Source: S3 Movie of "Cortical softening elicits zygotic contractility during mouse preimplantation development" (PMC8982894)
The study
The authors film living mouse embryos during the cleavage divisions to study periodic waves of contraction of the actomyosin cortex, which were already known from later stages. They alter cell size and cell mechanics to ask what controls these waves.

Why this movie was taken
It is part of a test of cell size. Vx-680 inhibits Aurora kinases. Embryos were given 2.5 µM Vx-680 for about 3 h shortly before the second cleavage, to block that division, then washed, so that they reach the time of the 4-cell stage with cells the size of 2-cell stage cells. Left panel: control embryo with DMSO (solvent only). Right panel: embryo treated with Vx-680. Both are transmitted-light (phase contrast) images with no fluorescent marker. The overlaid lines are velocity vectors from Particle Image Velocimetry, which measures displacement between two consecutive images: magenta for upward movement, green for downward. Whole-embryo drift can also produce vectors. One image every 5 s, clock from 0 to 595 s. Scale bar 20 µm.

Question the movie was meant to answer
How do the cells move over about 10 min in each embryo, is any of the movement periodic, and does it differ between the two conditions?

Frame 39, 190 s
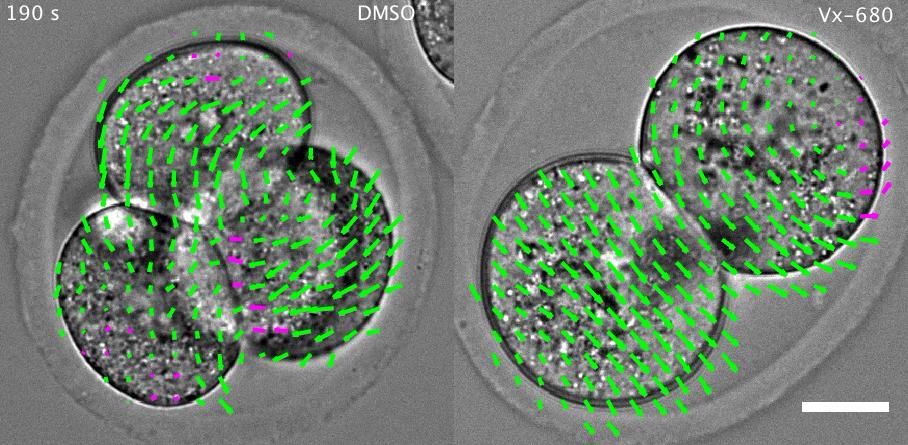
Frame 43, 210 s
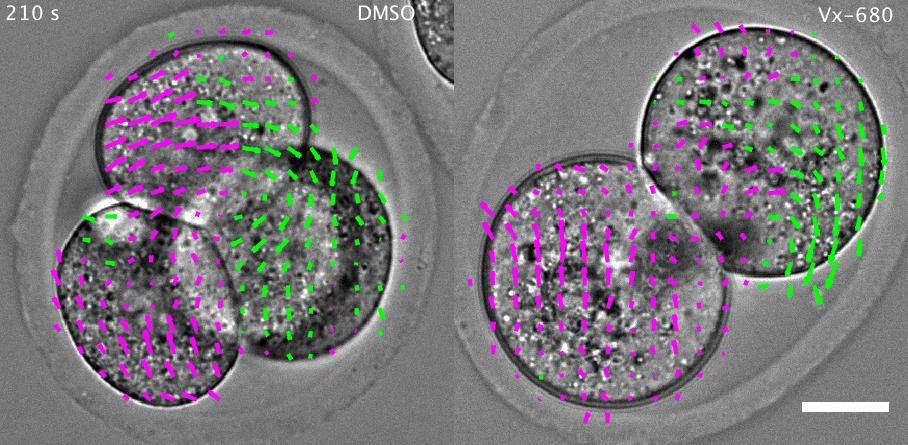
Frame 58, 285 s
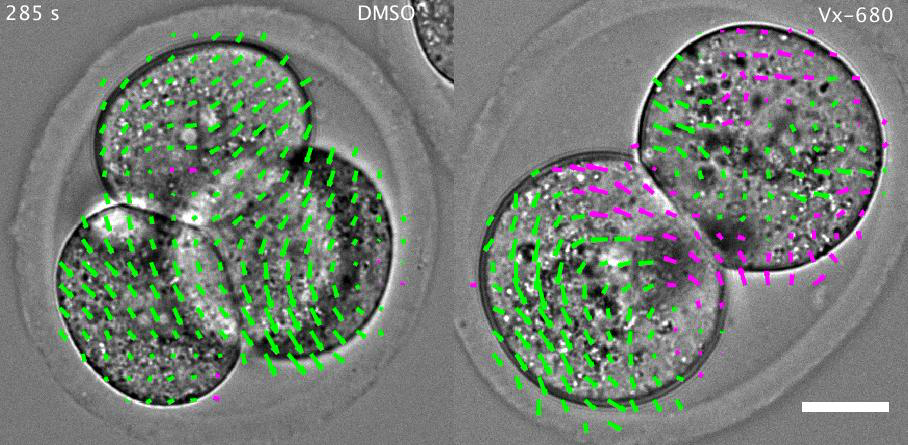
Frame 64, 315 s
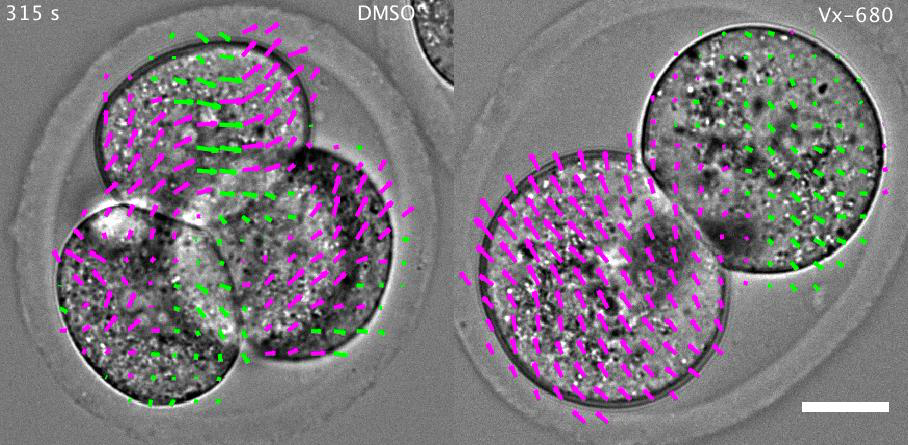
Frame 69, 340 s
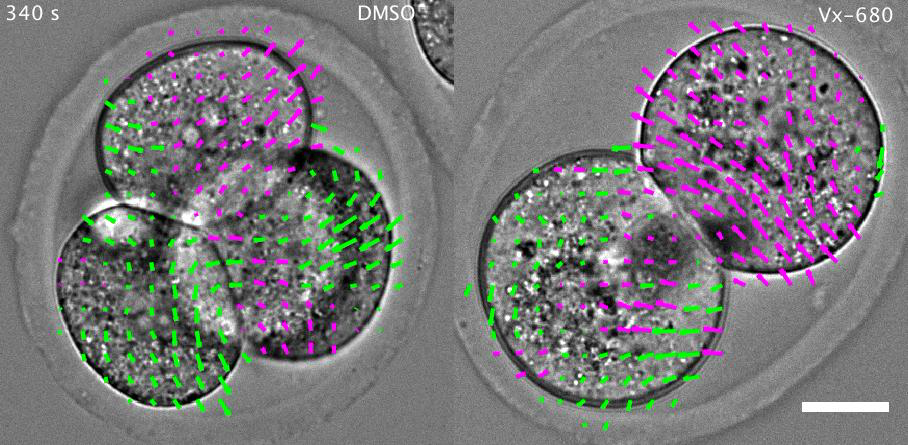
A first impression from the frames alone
Reversals may pass as one phase front through the lower cell, across the contact and into its partner. Seen: several reversals run in the same order. At 200-220 s the lower cell's outer half turns upward while its contact side still descends; then the whole lower cell rises, then the partner's contact half slackens, and the partner's far side is last to stop descending. At 315-340 s the lower cell rises as a whole while the partner is quiet, and then the partner rises, contact side first. At 355-375 s the lower cell's outer side descends first, then the whole cell, then the partner's contact edge turns down while its upper part still moves up and left. Rise peaks differ by about 25 s in three cycles (130/155, 230/255, 330/355 s), roughly a quarter cycle. Inference: the motion may be a two-cell mechanical wave, in which swing of one cell pulls or triggers the next through the adhesive contact, rather than two independent oscillators. Counter-evidence: at 105 s the lower cell's contact side turned upward before its outer side, and the order is lost after about 380 s. Two independent cells with similar periods could hold this lag for three cycles by chance.

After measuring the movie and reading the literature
Neighbouring embryo cells sway in sequence, briefly
In one two-celled mouse embryo of four examined, swaying appears earlier on one cell's outer side and 25-40 seconds later on its neighbour's far side for about three cycles before this order is lost, but one short film cannot tell a shared wave from two separate rhythms that push on each other.

First, the tests that are missing or that went against my reading. Separating the cells, weakening adhesion or ablating one cortex cannot be done from a film. No second Vx-680 pair is available. And a test run on checking favoured the reader: a continuous phase ramp describes the motion slightly better than a step at the contact in 6 of 6 overlapping windows.

Mouse blastomeres sway with a period near 90 s as waves of cortical contraction pass. The reader saw reversals run from the lower cell's outer side, through the contact, to the partner's far side, and proposed one mechanical wave.

I measured motion without the drawn vectors and subtracted the zona. In this one embryo, between about 130 and 370 s, the partner's far side follows the lower cell's outer side by 25-40 s. The order holds in 3 of 3 upward cycles, but the lag is not a steady 25 s, and in 1 of 3 the lower cell and the partner's contact half rise together. Vectors held for two frames and zona jitter make single colour changes unreliable.

Is it a front? At a single 100 s period the profile looks like two blocks with a jump, but at 115 s and a wider window it is close to a ramp. The broad-band difference is 2-4% of the variance, and the bootstrap interval clears zero in 2 of 6 windows. In the reader's window none of 48 shifted pairings reaches the ramp's share; over the whole record 48% do. So the sequence is real there, but short-lived. The phase difference later slips by almost two cycles, with no overall locking (p 0.57).

It does not repeat in 0 of 3 other two-cell pairs: one near zero lag, one without a stable lag, one in antiphase. These were untreated, solvent or latrunculin embryos. In 4 of 4 pairs the cells rotate in opposite senses at zero lag, so they are mechanically linked at once, which passive pushing would give. Two pairs show whole-record locking at uncorrected p 0.02-0.03, so full independence is not shown either.

The most likely reading is two cell-autonomous rhythms of similar period with passive pushing; weak coupling comes next and a travelling front last. This is inference: no cortex marker is present. The nearest paper I opened is the source, which states that waves persist in isolated cells and reports fraction oscillating and period for this experiment, not phase between cells. Longer films of many pairs, before and after separation, would decide.

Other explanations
1) Phase front through both cells (reader): about 12%. For: ramp preferred in 6 of 6 overlapping windows, 0 of 48 shifted pairings reach its share in 185-380 s. Against: peaks of lower cell and partner contact side coincide in 1 of 3 cycles; weak contact edge is early at 100 s; order lost later; whole-record ramp share reached by 48% of shifted pairings. Ramp preference is not specific: it also wins or ties in 8 of 8 windows of S1 and S8 DMSO, and loses in 4 of 4 of LatA.
2) Weakly coupled oscillators with transient phase locking: about 20%. For: lag over three cycles; whole-record locking at p 0.02 in LatA and p 0.03 in S1 outer-far (uncorrected, eight comparisons; S1 drift correction is poor), a check. Against: p 0.57 in the Vx-680 pair; offset differs by pair.
3) Drift and held vectors alone: about 3%. They distort single colour changes, but cells still differ after zona subtraction.
4) Waves round each circumference or out-of-plane motion seen in projection: compatible with the best explanation; edge motion is about two thirds translation and one third shape change.

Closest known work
PMC8982894 (source, opened) is nearest: same embryos, periodic waves stated to be cell autonomous. Left as new: a lag order between two touching blastomeres over three cycles in one embryo, which it does not measure.
PMC8096435 (opened): PIV and Fourier analysis in normal and Myh9/Myh10 mutant mouse embryos; passages read give period and amplitude, not intercellular phase.
PMC4445457 (opened): fly ventral furrow, pulses in neighbouring cells are correlated and can cooperate. Differs: epithelium, other animal, pulses.
PMC9803321 (abstract only): model of cell doublets as interacting active surfaces; no oscillation lag in the abstract.
Nothing found on a contraction wave crossing between mouse blastomeres; search limited to open titles and abstracts.

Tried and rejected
My first verdict, a clear step at the contact that excludes a wave, is withdrawn: it rested on single-period profiles in chosen windows, and the 115 s, 100-400 s profile and the broad-band fits went against it. The synthetic front and block controls show only that the method can tell the two apart at equal amplitude.
Overlay stretched in time: rejected. First PIV over-masked; no output; coordinate error in a check, fixed in a check. S1 axial data unused because drift correction leaves common motion (r 0.94-0.98). S8 DMSO motion is small (0.03-0.05 px/frame), so its lack of locking is weak evidence. Some S1 and DMSO ramp fits are near one cycle and not interpretable. Windowed r is slightly overstated (one value above 1). 4-cell movies not tested.

